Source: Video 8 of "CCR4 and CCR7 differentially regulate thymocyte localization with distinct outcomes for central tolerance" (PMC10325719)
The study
The authors ask what two chemokine receptors, CCR4 and CCR7, each do for the position and movement of developing mouse T cells (thymocytes) at different stages after positive selection. They sort thymocytes by stage and genotype, dye them, and film them in living thymus slices.

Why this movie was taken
It shows the most mature CD4 subset tested (CD4 single-positive, M1 + M2) from two mutants together in one slice: Ccr4−/−;Ccr7−/− double knockout (DKO, red) and Ccr7−/− (blue). The dyes used are CMTPX (red) and Indo-1 AM (blue). Green is the slice itself, from a pCX-EGFP mouse expressing EGFP ubiquitously; medulla and cortex, outlined and labelled, are told apart by stromal shape and EGFP intensity. Both panels show the same two-photon maximum projection (40 µm depth): left without tracks, right with cell tracks coloured by elapsed time. One image every 15 s for about 15 min; printed clock 0:00 to 14:45. The scale bar label is small, apparently 50 µm.

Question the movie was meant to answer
How are thymocytes of the two genotypes distributed between medulla and cortex, and how do they move?

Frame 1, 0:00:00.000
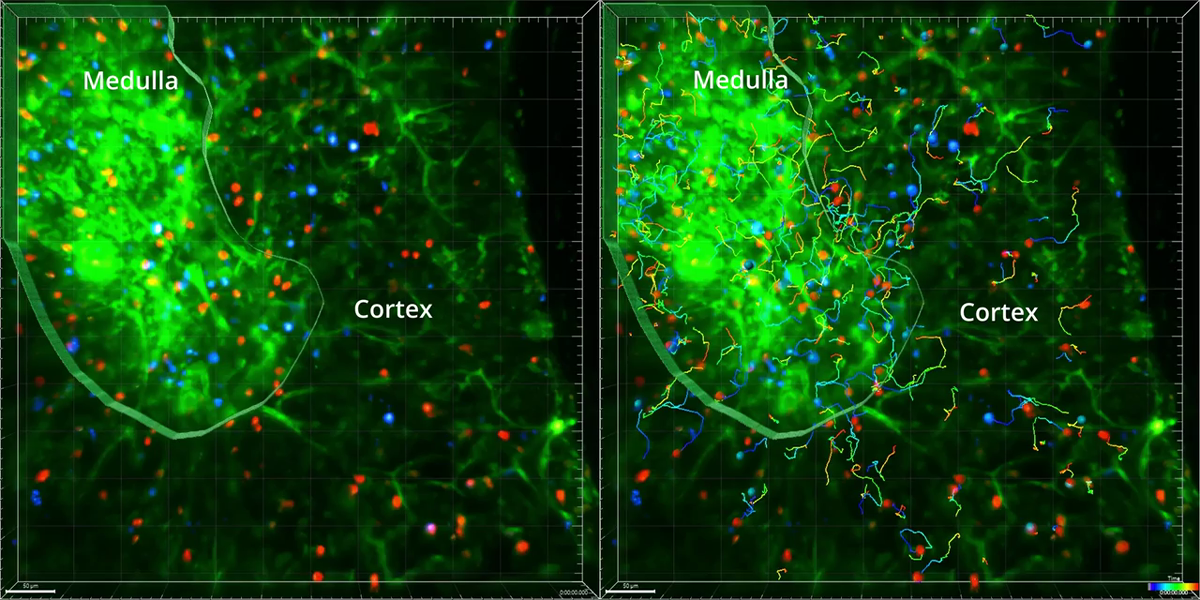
This is a living thymus slice seeded with mature CD4 single-positive thymocytes, which normally scan medullary epithelial and dendritic cells for self-antigens before leaving the organ. In earlier work CCR7 was the main receptor drawing mature thymocytes into the medulla, while CCR4, responding to CCL17 and CCL22, was highest soon after positive selection (PMC6053179). Whether CCR4 matters for migration has been disputed: one study found it dispensable, with similar medullary accumulation of single-positive cells in Ccr7−/− and double-knockout thymus (PMC4105241). Both populations here lack CCR7, so the comparison asks whether CCR4 adds anything at this late stage. There is no wild-type population in this slice to show the effect of losing CCR7 itself.

The host stroma, expressing EGFP, forms a dense, bright medulla and a sparser cortex of branched cells, probably epithelial and other stromal cells. Both CMTPX-labelled DKO and Indo-1-labelled Ccr7−/− thymocytes already occupy both compartments. Per tissue area, a rough spot count puts both two to three times denser in the medulla, so neither is excluded from it. DKO cells look more numerous in the outer cortex, but without the numbers added, that is not evidence of a CCR4 effect. Medullary EGFP overlap also makes the dyes harder to separate.

Most cells are rounded and a few elongated, but one frame cannot show motion. The tracks, drawn in advance for the whole recording, indicate winding paths in both compartments, densest in the medulla and near its border.

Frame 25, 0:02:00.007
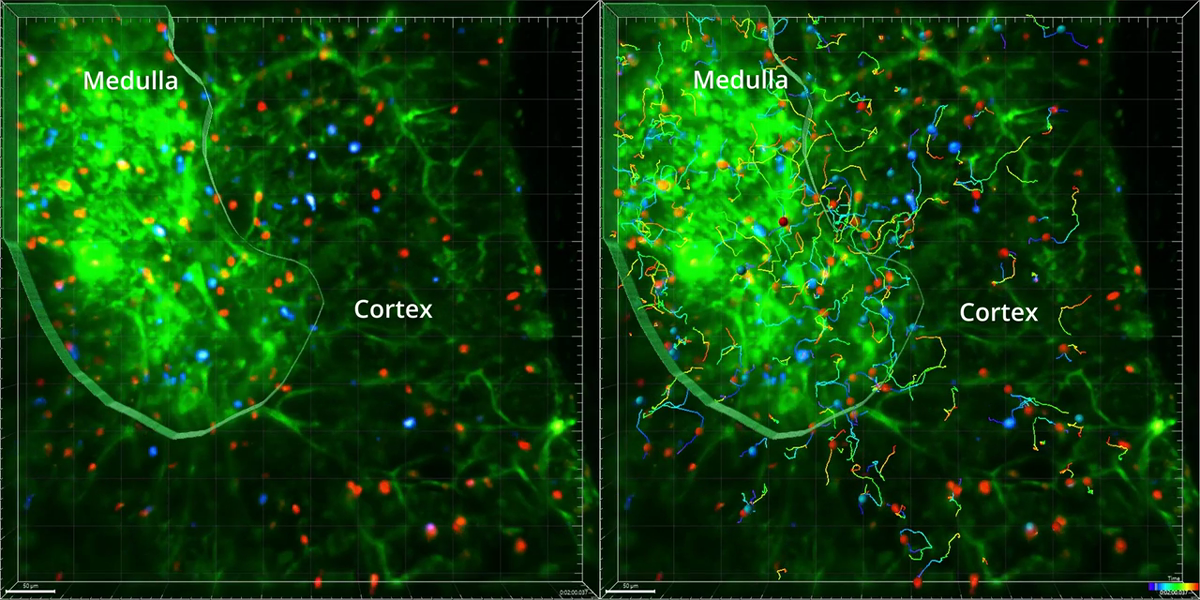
Thymocytes of both genotypes are migrating through a stromal scaffold that stays fixed, so their displacement reflects crawling rather than slice drift. One Ccr7−/− cell in the cortex advances about 20 µm over these two minutes, roughly 10 µm/min, and a DKO cell in the outer cortex also shifts position. In the medullary lobe, DKO neighbours rearrange and Ccr7−/− cells move over short distances. Amoeboid crawling, driven by actin and myosin, is the probable mechanism, so neither receptor appears to be required for motility itself.

DKO cells are also passing the border in both directions. One that starts about 13 µm outside the lower edge of the medulla enters by about 1:30, while a neighbour lying on the edge slips out into the cortex by 2:00. A cell without CCR4 or CCR7 can therefore still enter the medulla, and these two opposite crossings give no sign of a shared direction.

Movement is uneven. Several DKO cells deep in the cortex barely move, as does one cell carrying both dye signals. They may be pausing on stromal or antigen-presenting cells, or be unhealthy; the dual signal could be overlap in depth or dye taken up by a phagocyte. Two minutes is too short to exclude weak guidance or a CCR4 effect.

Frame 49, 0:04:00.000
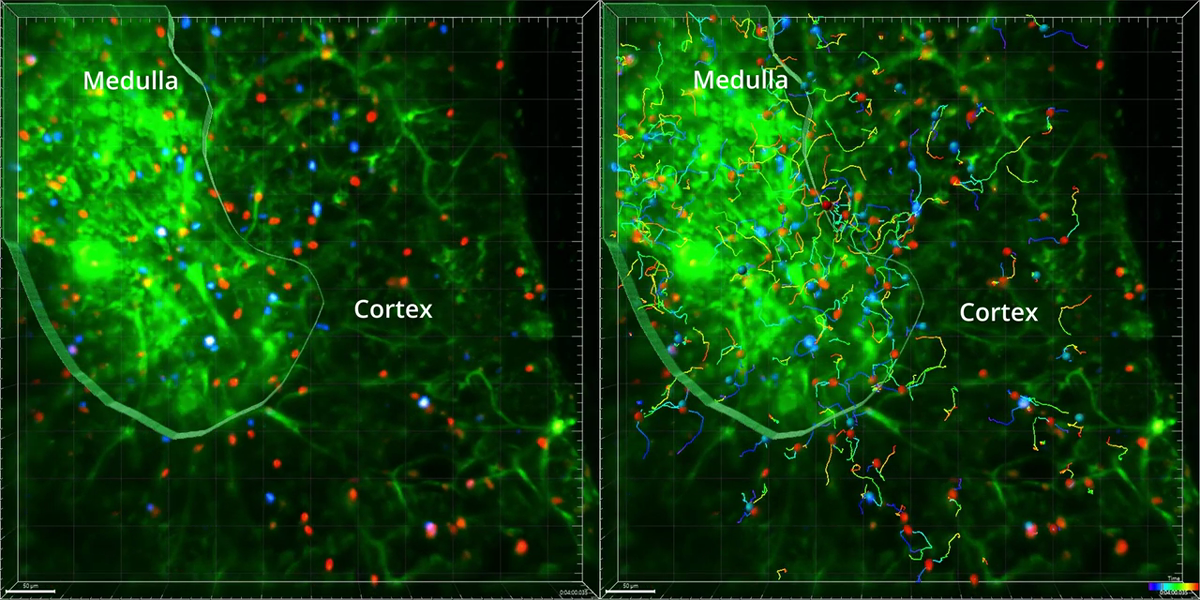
Individual thymocytes keep crossing the medullary border in both directions, with no collective drift. At the lower edge, the DKO cell that entered earlier goes on to about 30 µm inside by 4:00, while a Ccr7−/− cell beside its path leaves the medulla at about 2:30 and is 12 µm out in the cortex by 4:00. Neither receptor is therefore needed to pass the border, and the border does not hold back a cell that is still CCR4-sufficient.

Paths elsewhere wind. One DKO cell in the upper cortex moves about 25 µm closer to the medulla, while the Ccr7−/− cell in the lower cortex covers a similar distance roughly along, or slightly away from, it. That is about 13 µm/min net for each, so these examples show no obvious speed cost from also losing CCR4, though two cells cannot represent their populations.

In the medulla, one Ccr7−/− cell holds its position throughout; another changes direction and shifts only about 15–20 µm. Such pauses and turns fit scanning of antigen-presenting stromal or dendritic cells, but those contacts are not labelled.

The dual-signal object in the lower cortex remains parked but lengthens from about 10 to 14 µm, with Ccr7−/− signal capping one end. That weakens a chance overlap between moving cells and leaves adhering cells or a phagocyte more likely.

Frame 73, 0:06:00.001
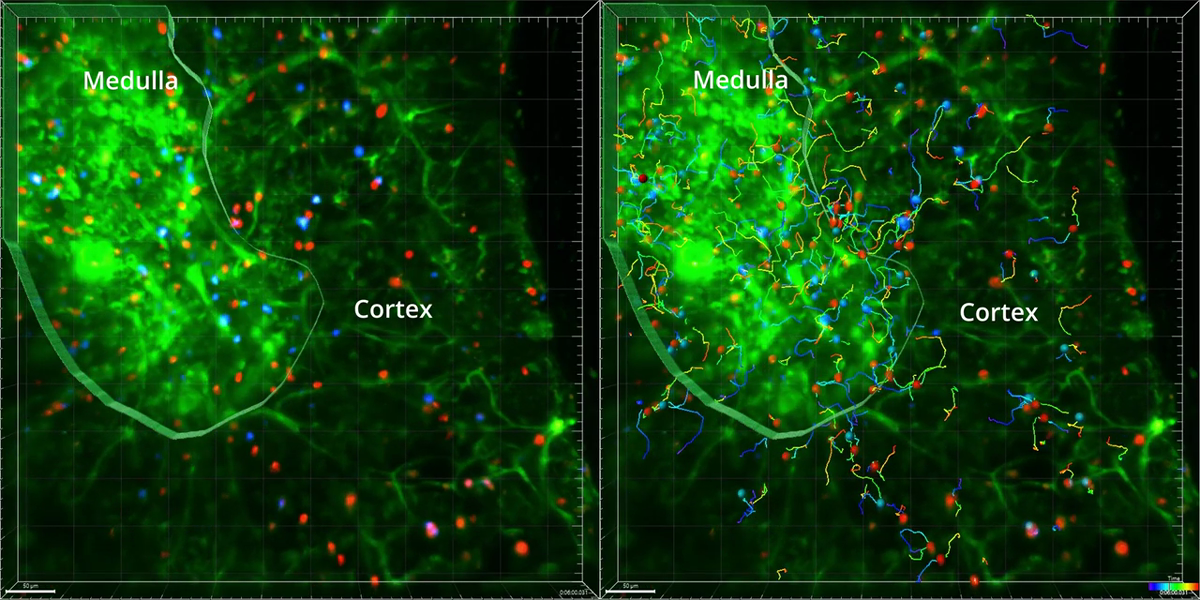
Thymocytes of both genotypes alternate between crawling and stopping, and still show no shared direction relative to the medulla. The upper cortical DKO cell that had been heading inward now reverses and moves nearly 20 µm outward, mostly in the first minute or so, then slows where its signal meets that of a Ccr7−/− cell. A turn by one cell suggests wandering more than steady guidance.

In the medulla, a bright Ccr7−/− cell advances about 25 µm in bursts separated by a pause, ending near the narrow end of a wedge-shaped stromal cell, while the stationary one remains parked, now for six minutes. Stops this long could be contacts with antigen-presenting cells.

Just outside the medullary border, four DKO cells draw into a tight cluster by about 5:00. Ccr7−/− signal appears among them from about 5:15, so the gathering is probably mixed. They could be sharing a stromal or perivascular niche, or meeting by chance; they do not cross as a group. Farther out in the cortex, a DKO and a Ccr7−/− cell briefly merge their dye signals and then separate, as expected for passing cells, whereas the dual-signal object deep in the cortex stays put.

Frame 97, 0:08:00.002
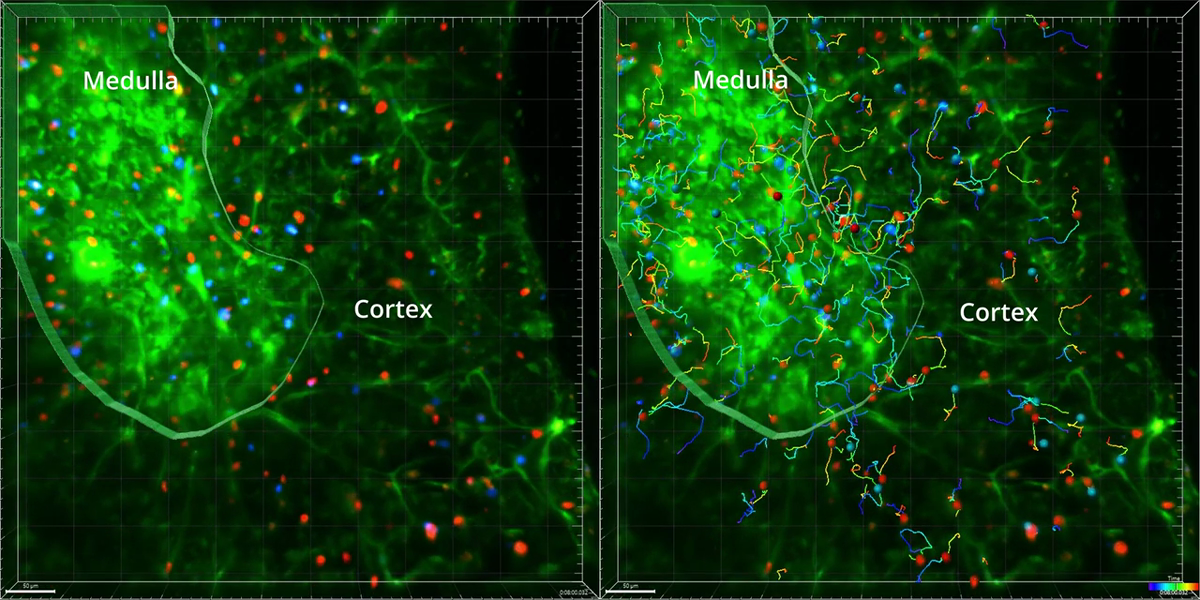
Mature thymocytes are trading places across the corticomedullary border rather than flowing one way. A DKO cell on the edge of the medullary lobe moves out between about 6:15 and 7:15 and joins the cluster beside the stromal strand, while one member of that cluster settles onto the border by 7:45. A dim Ccr7−/− cell, probably one that was among the cluster, passes the border at about 7:00 and is roughly 10 µm inside by 8:00. Farther up, a Ccr7−/− cell that has rested on the border for several minutes comes off it into the cortex. The cluster is thus a changing set of cells of both genotypes. A DKO-dye cell at the far end of the strand has not moved at all since 0:00 and lies within EGFP signal, so it may be dead or engulfed and says little about a niche.

Nearby, two Ccr7−/− cells come together and overlap DKO signal. In the medulla the stationary Ccr7−/− cell is still parked at eight minutes, compatible with a long contact, reduced health or physical trapping.

In the cortex, several DKO cells and the dual-signal object barely move, while a lower DKO cell turns and travels roughly 15 µm. Pausing therefore occurs in both compartments and cannot by itself be taken as medullary antigen scanning.

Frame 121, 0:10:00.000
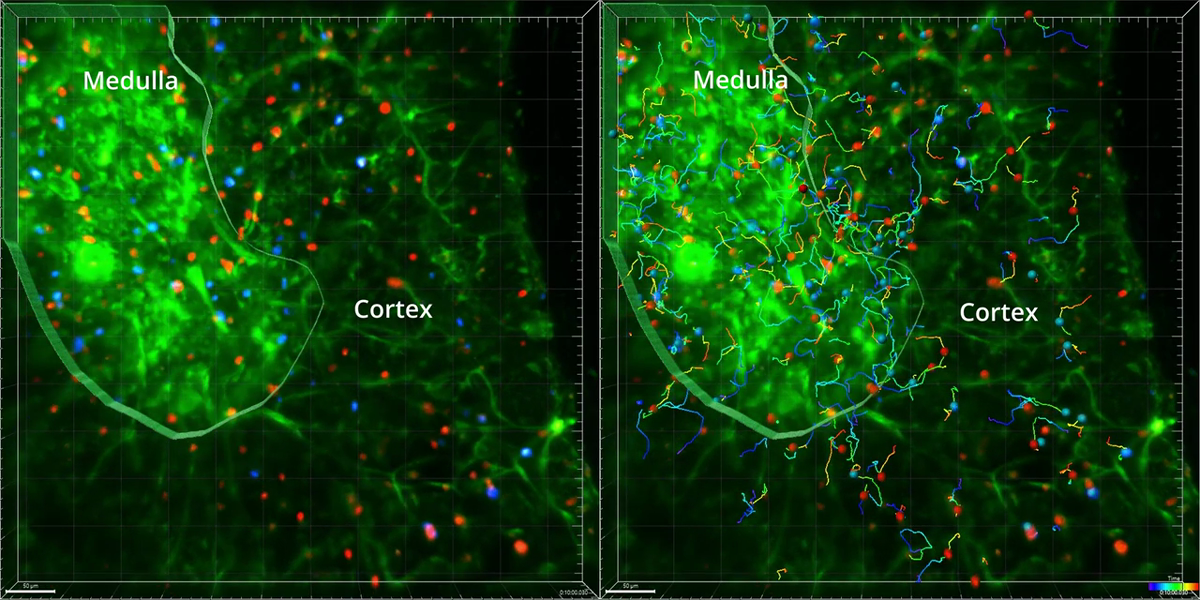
The border gathering now breaks up in both directions. The DKO member that had settled on the border moves into the medulla from about 8:00 and lies nearly 20 µm inside by 9:15, among other DKO cells shuffling there. Other members stay outside, slide a short way and line up along the stromal strand by 10:00. A Ccr7−/− cell from the earlier cortical encounter heads for the same stretch of border, while the Ccr7−/− cell that left the medulla farther up moves deeper into the cortex. A strand guiding or holding cells, probably by adhesion, would explain the row. One DKO entry does not show attraction, since other cells are going the opposite way.

Inside the medulla, a DKO signal overlaps the Ccr7−/− cell at the narrow end of the wedge-shaped stromal cell around 9:00, then fades; another mixed pair forms beside the same stromal cell by 9:45. Passing at different depths could explain both. A DKO cell stays at the edge of the large EGFP-bright structure, so prolonged stopping in the medulla occurs in both genotypes. In the cortex, the dual-signal object and several DKO cells remain parked.

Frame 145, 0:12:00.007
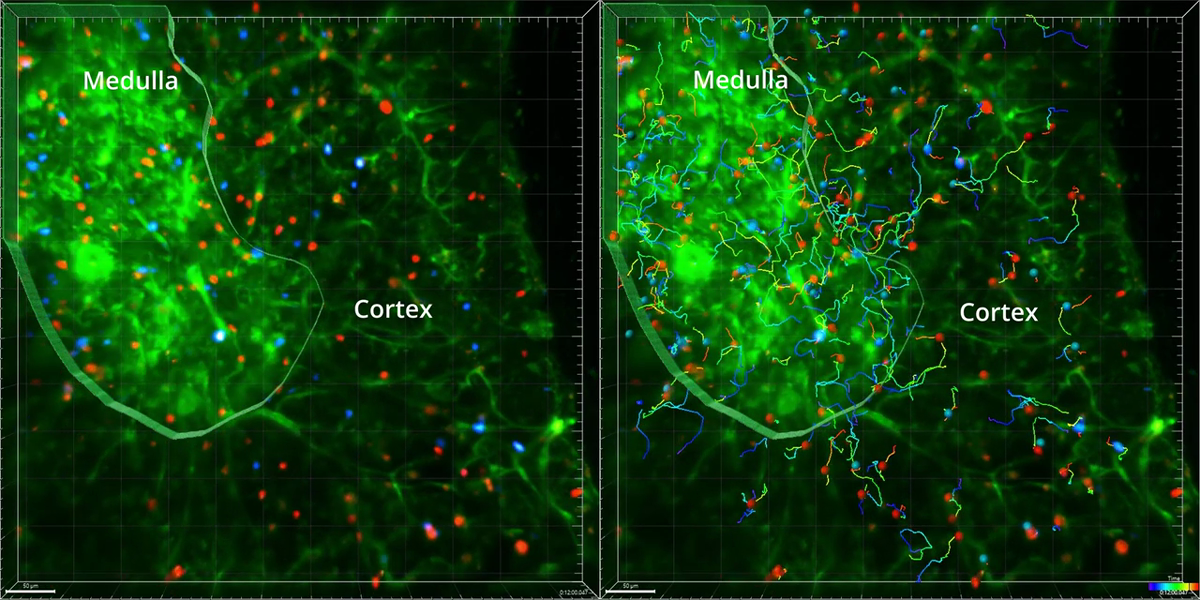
Mature thymocytes are making and breaking contacts along the medullary stroma, and the DKO gathering at the border now loosens. Its members fan out, mostly on the cortical side, so this is probably a transient stop rather than a stable niche. The Ccr7−/− cell approaching from the cortex, where it met DKO cells several minutes ago, reaches the border beside the stromal strand by about 10:45 and stays there, without going deeper by 12:00. Both genotypes therefore use this spot, which suggests local adhesion or tissue structure more than a CCR4-dependent cue.

In the medulla, the Ccr7−/− cell at the tip of the wedge-shaped stromal cell brightens and creeps about 15 µm, ending just past the tip, while DKO signal stays at the tip. The apparent mixing around 11:00–11:30 is weak evidence for dual contact, because very bright Ccr7−/− cells also spill into the DKO channel when alone. The DKO signal seen separately beside it is more reliable, so the two genotypes are neighbours here, perhaps successive visitors to one stromal surface, though depth overlap remains possible.

In the lower cortex, a Ccr7−/− cell disappears and a DKO cell appears, probably by crossing the limits of the imaged volume. The dual-signal object stays parked.

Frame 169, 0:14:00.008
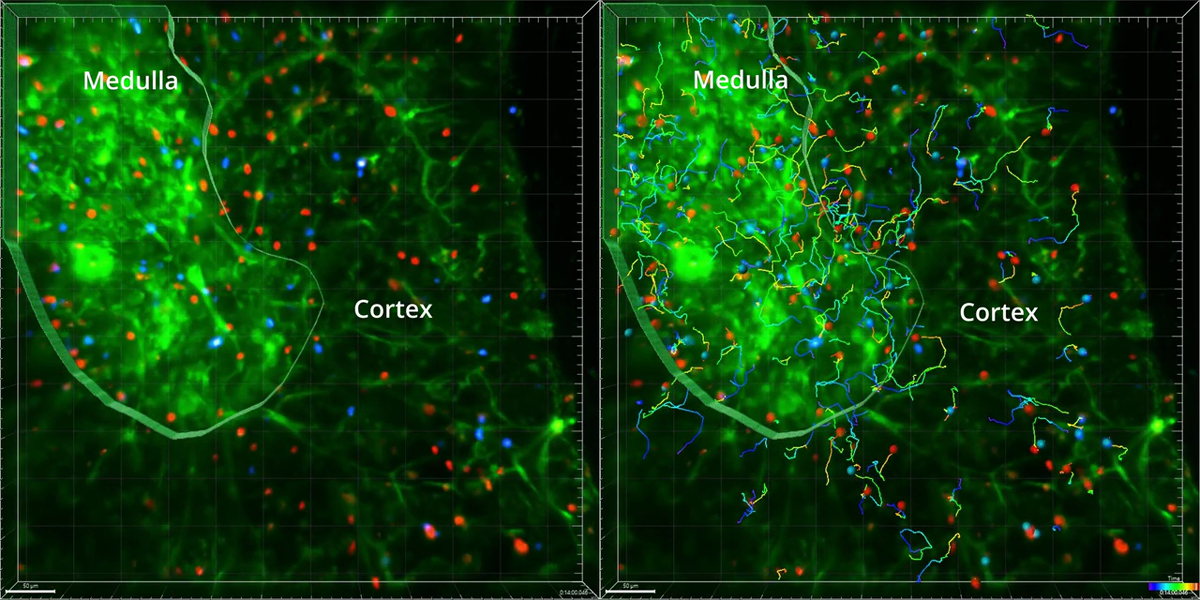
Mature thymocytes are visiting the same stromal surfaces one after another. At the narrow end of the wedge-shaped medullary cell a DKO cell stays attached to the tip, while the bright Ccr7−/− cell drifts slowly away and lies about 20 µm off by 14:00. Farther up the wedge another Ccr7−/− cell has sat beside it since 0:00; DKO signal reaches it from about 12:30 and overlaps until about 13:20, and by 14:00 that spot shows mostly Ccr7−/− signal again. Long stays by one cell and short visits by others make a shared adhesive or antigen-presenting surface somewhat more likely, though its identity is unknown and the projection cannot prove contact.

At the border, the Ccr7−/− cell beside the strand shifts slightly along it and dims, possibly by moving in depth. DKO cells remain nearby, and one from the medullary side ends up straddling the border, so there is still no inward flow.

A Ccr7−/− cell appears just beyond the outer edge of the EGFP-labelled cortex at about 12:30 and stays there, probably having entered the imaged depth. The dual-signal object remains parked. Both genotypes are therefore still motile and still spread across both compartments, with no visible CCR4-dependent difference; only replicated, quantified tracks could exclude a small one.

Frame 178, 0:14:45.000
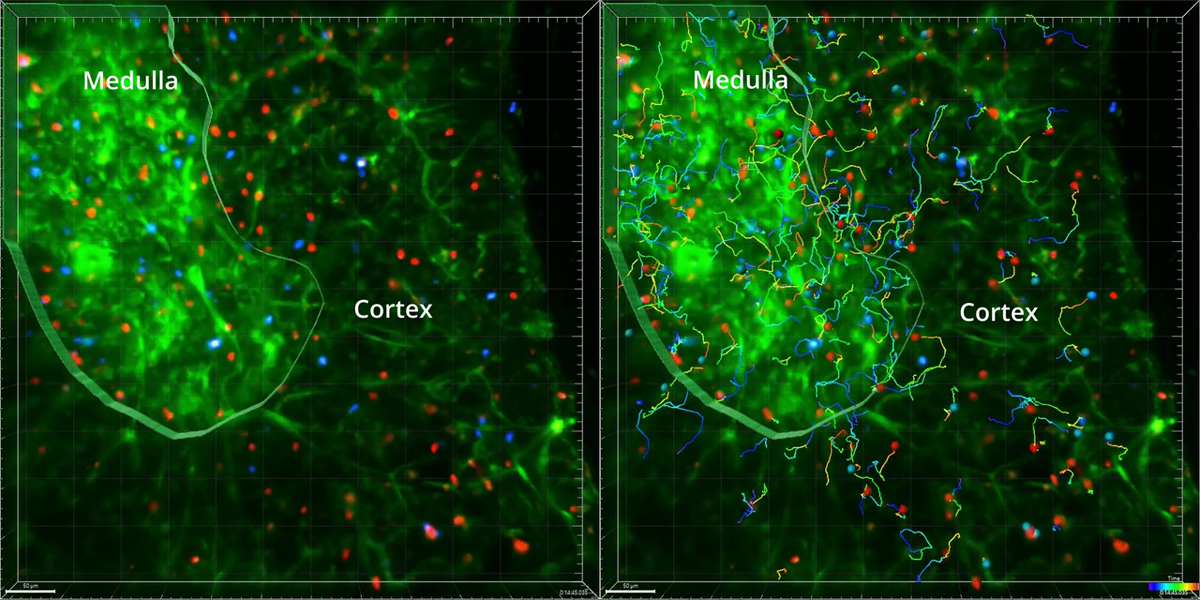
Over these last 45 seconds, mature thymocytes mainly continue the same local crawling and pausing, without net exchange between compartments. A Ccr7−/− cell just outside the medullary border moves about 10 µm, roughly along the border and slightly away from it, while DKO cells beside the stromal strand only shift among themselves and the Ccr7−/− cell there stays but keeps fading. At the wedge-shaped stromal cell, the long-resident Ccr7−/− cell is still beside the shaft, the DKO cell still at the tip and the second Ccr7−/− cell about 20 µm beyond it. DKO signal near the broad part is almost gone, so that mixed meeting was probably brief. The dual-signal object never leaves its place.

By the end, both genotypes still occupy and crawl in both compartments, and each has sent cells across the border in both directions. Without CCR7, also losing CCR4 therefore causes no obvious further defect in these mature cells, as expected if CCR4 matters mainly earlier. Their presence in the cortex fits weakened medullary attraction, but without wild-type cells this movie cannot show that, and fifteen minutes could miss slow accumulation.

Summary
Mature CD4 thymocytes crawl through a fixed EGFP-expressing stroma, alternating runs with stops. In other work, CCR7 was the main receptor guiding such cells to the medulla; both populations here lack it. From 0:00 to 14:45, DKO and Ccr7−/− cells occupy both medulla and cortex. Between 2:00 and 4:00, one cell of each genotype covers about 25 µm net (roughly 13 µm/min); the DKO cell moves toward the medulla, then turns and moves outward again by 6:00. Paths wind, and cells cross the border both ways. A DKO cell enters at about 1:30 and another by 9:15, while others leave by 2:00 and 7:15. Ccr7−/− cells leave at about 2:30 and by 8:00, and one enters at about 7:00.

DKO cells gather at the border by 5:00, with Ccr7−/− signal among them, exchange members with both compartments and fan out by 12:00, when a Ccr7−/− cell arriving from the cortex occupies the same place. In the medulla, thymocytes of both genotypes stop beside a wedge-shaped stromal cell. Some cells stay parked in both compartments, so stopping alone does not identify antigen scanning. Motility probably relies on actomyosin and does not require either receptor.

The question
The movie answers it partly. A rough spot count makes both genotypes about two to three times denser per area in the medulla than in the cortex, and both move along winding tracks with pauses. Among moving cells, rough automated tracks give similar median net rates over two minutes, about 4–5 µm/min for either genotype in either compartment. Each genotype crosses the border in both directions without obvious net flow, so removing CCR4 in addition to CCR7 causes no clear further defect by eye. This fits an earlier report of comparable medullary accumulation of single-positive thymocytes in Ccr7−/− and double-knockout mice (PMC4105241), although other work found that CCR4 contributes to medullary entry (cited in PMC6053179).

These estimates come from one slice and are not a test. The numbers added are unknown, EGFP obscures the dyes in the medulla, and tracks are coloured by time rather than genotype. Stationary cortical spots are mostly in the DKO dye channel, but several are dim and lie on EGFP-bright stroma, so autofluorescence could inflate that count. Without wild-type cells, the movie cannot show what losing CCR7 does. In the companion slice with CCR7-sufficient cells of this stage (Video 7), the same count gives about four-fold medullary enrichment for wild type but only about two-fold for Ccr4−/−, so slice and dye effects cannot be separated from genotype. Quantification across replicate slices is needed.

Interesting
1. At the border, cells of both genotypes gather near a stromal strand from about 5:00, exchange with medulla and cortex, and disperse by 12:00. The strand may be an adhesive or perivascular site independent of both receptors. Confidence: moderate for the gathering, low for its cause. Label vessels and fibroblasts, compare dwell times with random locations, and block integrins.

2. One Ccr7−/− cell sits beside the wedge-shaped medullary cell nearly throughout, while DKO and other Ccr7−/− cells visit; by 14:00 one has drifted about 20 µm off the tip while a DKO cell stays. It may be an antigen-presenting or adhesive partner, though projection and dye spill-over from bright Ccr7−/− cells can create apparent contacts. Confidence: low to moderate. Inspect single z-planes, label dendritic and epithelial cells, and test MHC II blockade with calcium imaging.

3. One lower-cortical object carries both dyes and never moves away, but lengthens from about 10 to 15 µm as Ccr7−/− signal separates toward its ends. It could be a group of adhering cells, a phagocyte holding remains of both populations or a dying cell. Confidence: high that it is stationary, low on identity. Macrophage and death markers with three-dimensional views would separate these. If similar objects are common, clearance could bias cell counts.

